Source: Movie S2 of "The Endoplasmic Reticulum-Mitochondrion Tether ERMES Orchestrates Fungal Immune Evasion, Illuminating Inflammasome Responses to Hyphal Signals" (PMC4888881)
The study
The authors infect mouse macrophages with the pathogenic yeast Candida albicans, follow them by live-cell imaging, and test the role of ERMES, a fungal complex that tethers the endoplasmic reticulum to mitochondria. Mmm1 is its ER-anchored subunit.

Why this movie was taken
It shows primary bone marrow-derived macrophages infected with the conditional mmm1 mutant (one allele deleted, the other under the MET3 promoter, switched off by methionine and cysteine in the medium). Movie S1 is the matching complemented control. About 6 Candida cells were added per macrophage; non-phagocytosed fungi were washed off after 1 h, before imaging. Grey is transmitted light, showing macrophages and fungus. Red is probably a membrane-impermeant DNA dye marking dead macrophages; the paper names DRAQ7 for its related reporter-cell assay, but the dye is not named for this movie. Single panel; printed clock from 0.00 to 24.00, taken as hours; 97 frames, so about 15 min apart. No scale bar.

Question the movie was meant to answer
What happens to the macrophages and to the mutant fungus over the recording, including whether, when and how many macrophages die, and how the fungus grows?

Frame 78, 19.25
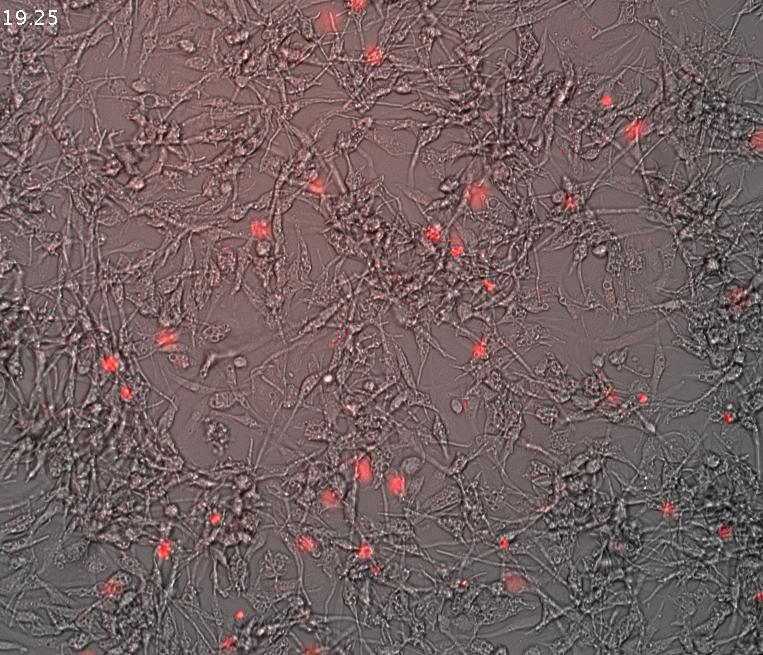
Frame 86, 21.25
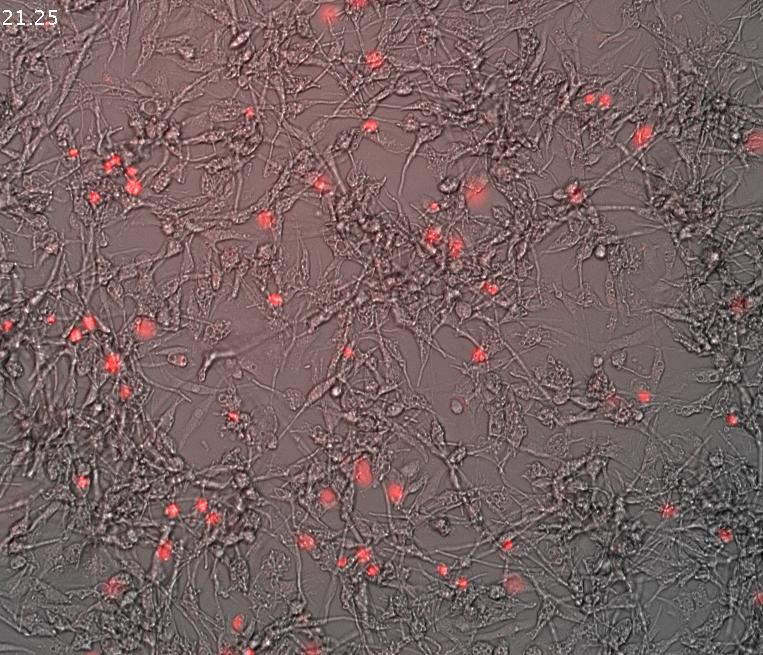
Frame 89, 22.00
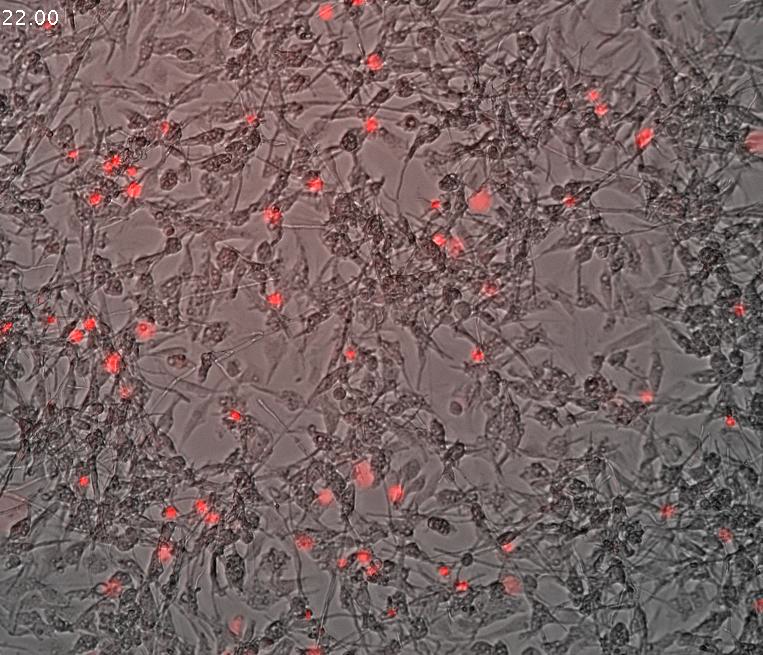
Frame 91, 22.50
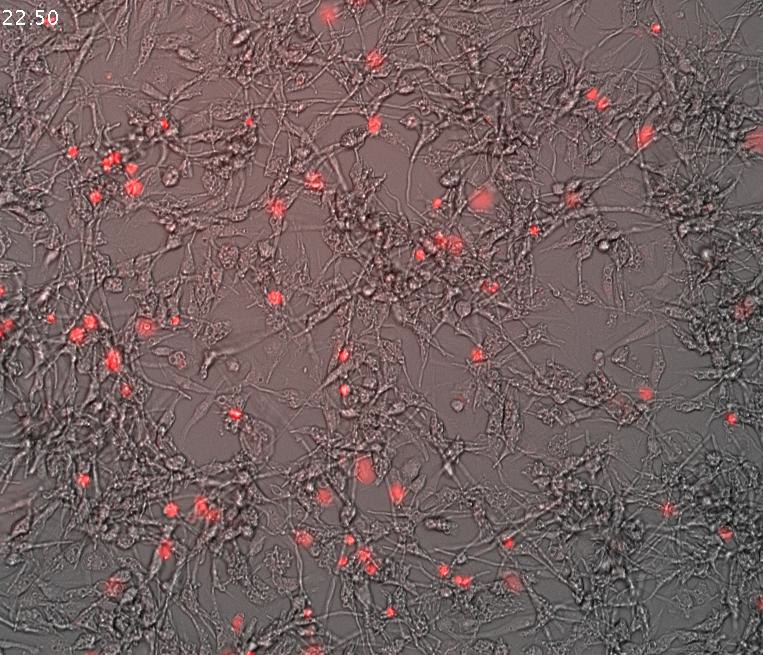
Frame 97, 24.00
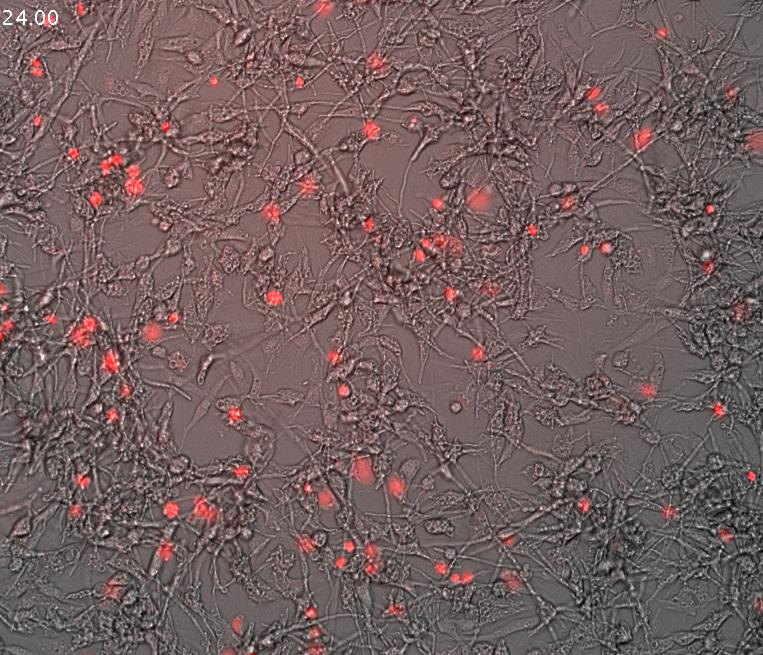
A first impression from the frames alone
Late macrophage deaths appear in tight local groups, as if death or its trigger were shared between neighbours. Seen: the upper-left mesh has almost no strong dye signal at 19.25, two close signals at 19.75 and about five by 20.50, with more by 24.00. Left-margin and lower-left groups also grow, while earlier deaths were scattered. Inference: a shared local trigger fits. It could be local nutrient depletion, a common fungal clone or infection load, damage signals or toxin from the first cells to lyse, or fungi freed by one lysis infecting the next cell. Spreading lysis would differ from a uniform medium-wide glucose collapse, because small nutrients should diffuse and mix over such distances within hours.

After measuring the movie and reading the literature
One small late cluster of macrophage deaths
Late in an infection with a weakened Candida strain, five or six macrophages in one fungal tangle died within about an hour, but the roughly 49 other late deaths in that field showed no clear grouping in time with their neighbours.

What would decide the cause was not available: a replicate field, fungal load per cell, and an inflammasome marker in these macrophages. The claim kept is narrow: one burst, 5 of 54 late deaths.

Macrophages infected with the mmm1 mutant show a late resurgence of death: bright dye spots fall to 26 near 18 h and reach 88 by 24 h. In the upper-left mesh no cell is strongly dye-positive at 19.25 h, two adjacent ones are at 19.75 h, and five or six by 20.75 h. Scanning the whole field for the densest hour, this patch wins: five deaths where shuffled times give 2.9 at best (p=0.011 at 45 px; 0.056 at 60 px; 0.43 at 30 px; stronger if a twin-nucleus cell counts as two).

The other 49 late deaths do not follow suit. Neighbour pairs match chance (7 v 6.5, p=0.49), no other window is significant, and new deaths are not nearer existing dead cells. The lower-left group is spread over hours; the left margin has four deaths in an hour but is not significant. Against this reading, late deaths as a whole lie somewhat closer together than the mapped macrophages (43 v 30.4 pairs within 60 px, p=0.018), and a weak residue stays without the patch (p=0.08 at 30 px). Early deaths also show pair excess, so they were not cleanly scattered. The test finds strong planted spread in 100 of 100 runs; weaker spread was not simulated.

None of four other movies repeats it robustly. The control wave has at most a 1.17-fold excess. One hourly movie had an excess that disappeared after merging close spots.

By eye, the patch lies on a fungal tangle visible from about 5-7 h, and two of its five dying cells had rounded about three hours before late dye uptake. That leans towards shared exposure to one hub, but the other three were not shown to round, dead cells had been nearby in the first 13 h, and hyphal density predicts death poorly. Chance and local spread both remain open.

The paper plots percentage dead (Fig 2B) and describes heterogeneous, threshold-like activation. I found no spatial analysis in the parts opened; Figs 1, 5, 6 and most supplementary figure pages were not opened. Successive killing round a clump is known for M. tuberculosis (PMC5319838). I found no Candida report in a short search.

Verdict: one genuine-looking local burst; a trigger shared between neighbours in general is not supported.

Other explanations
1) Chance extreme with post-hoc choice: scan p from 0.005 to 0.43 depending on radius and counting; one field; no robust repeat. About 30%.
2) Lysis-to-neighbour spread (damage signals, specks, vesicles, freed fungi). For: adjacent first pair, three more within 1 h; dead cells in the crop earlier; pair excess with the patch included. Against: 2 of 5 rounded about 3 h before late dye uptake; no excess at 30-min lags against shuffled times (p=0.18-0.43; though against redrawn positions 30 px gives p=0.02-0.04); no nearness to earlier dead cells. About 15-20%.
3) Double-counted nuclei: pairs 9-12 px apart can be one cell; inflates pair counts, but the patch keeps five separate spots.
4) Focus or display artefact: defocus at frames 89-90 comes after the burst; left/right counts hold over thresholds 30-60. Rejected.
5) Left-to-right wave: 26, 18, 10 late deaths by thirds, but position v time rho 0.18, p=0.19. Not shown.
6) Local glucose depletion: not testable here.

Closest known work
Nearest opened: PMC5319838 (M. tuberculosis, passages): a bacterial clump kills successive macrophages. Same: deaths grouped round a microbial clump. Different: organism, day-scale, tracked re-uptake of dead cells. Left as new: only one hour-scale burst of 5-6 deaths in a Candida tangle, cause untested.
PMC4888881 (source, opened): heterogeneous threshold activation; no spatial analysis in the parts read.
PMC7433900 (keyword search returned no match for cluster, neighbour, spatial, local, bystander or threshold).
PMC8602704 (passages): pyroptosis lets Candida escape; no neighbour clustering found.
Search listings only: PMC6189146 (candidalysin; causes of lysis), PMC11947162 (ferroptosis spread by contact), PMC12916272 (vesicle transfer of gasdermin pores), PMC3430961 (Candida and multinuclear macrophages).

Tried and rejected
Tracker-only event list: 45 px/1 h p=0.007 unmerged, 0.20 merged at 13 px, so events were curated by eye and nulls rebuilt on a macrophage map. Uniform-random spatial null showed no excess; the macrophage-map null did at 30 and 60 px (p=0.02) and weakened without the patch (p=0.08, 0.11). Hourly same-frame excess did not survive merging, consistent with split nuclei. Left-to-right wave, hyphal density and nearness to prior dead cells were weak or absent. PMC3430961 could not be opened for lack of calls.

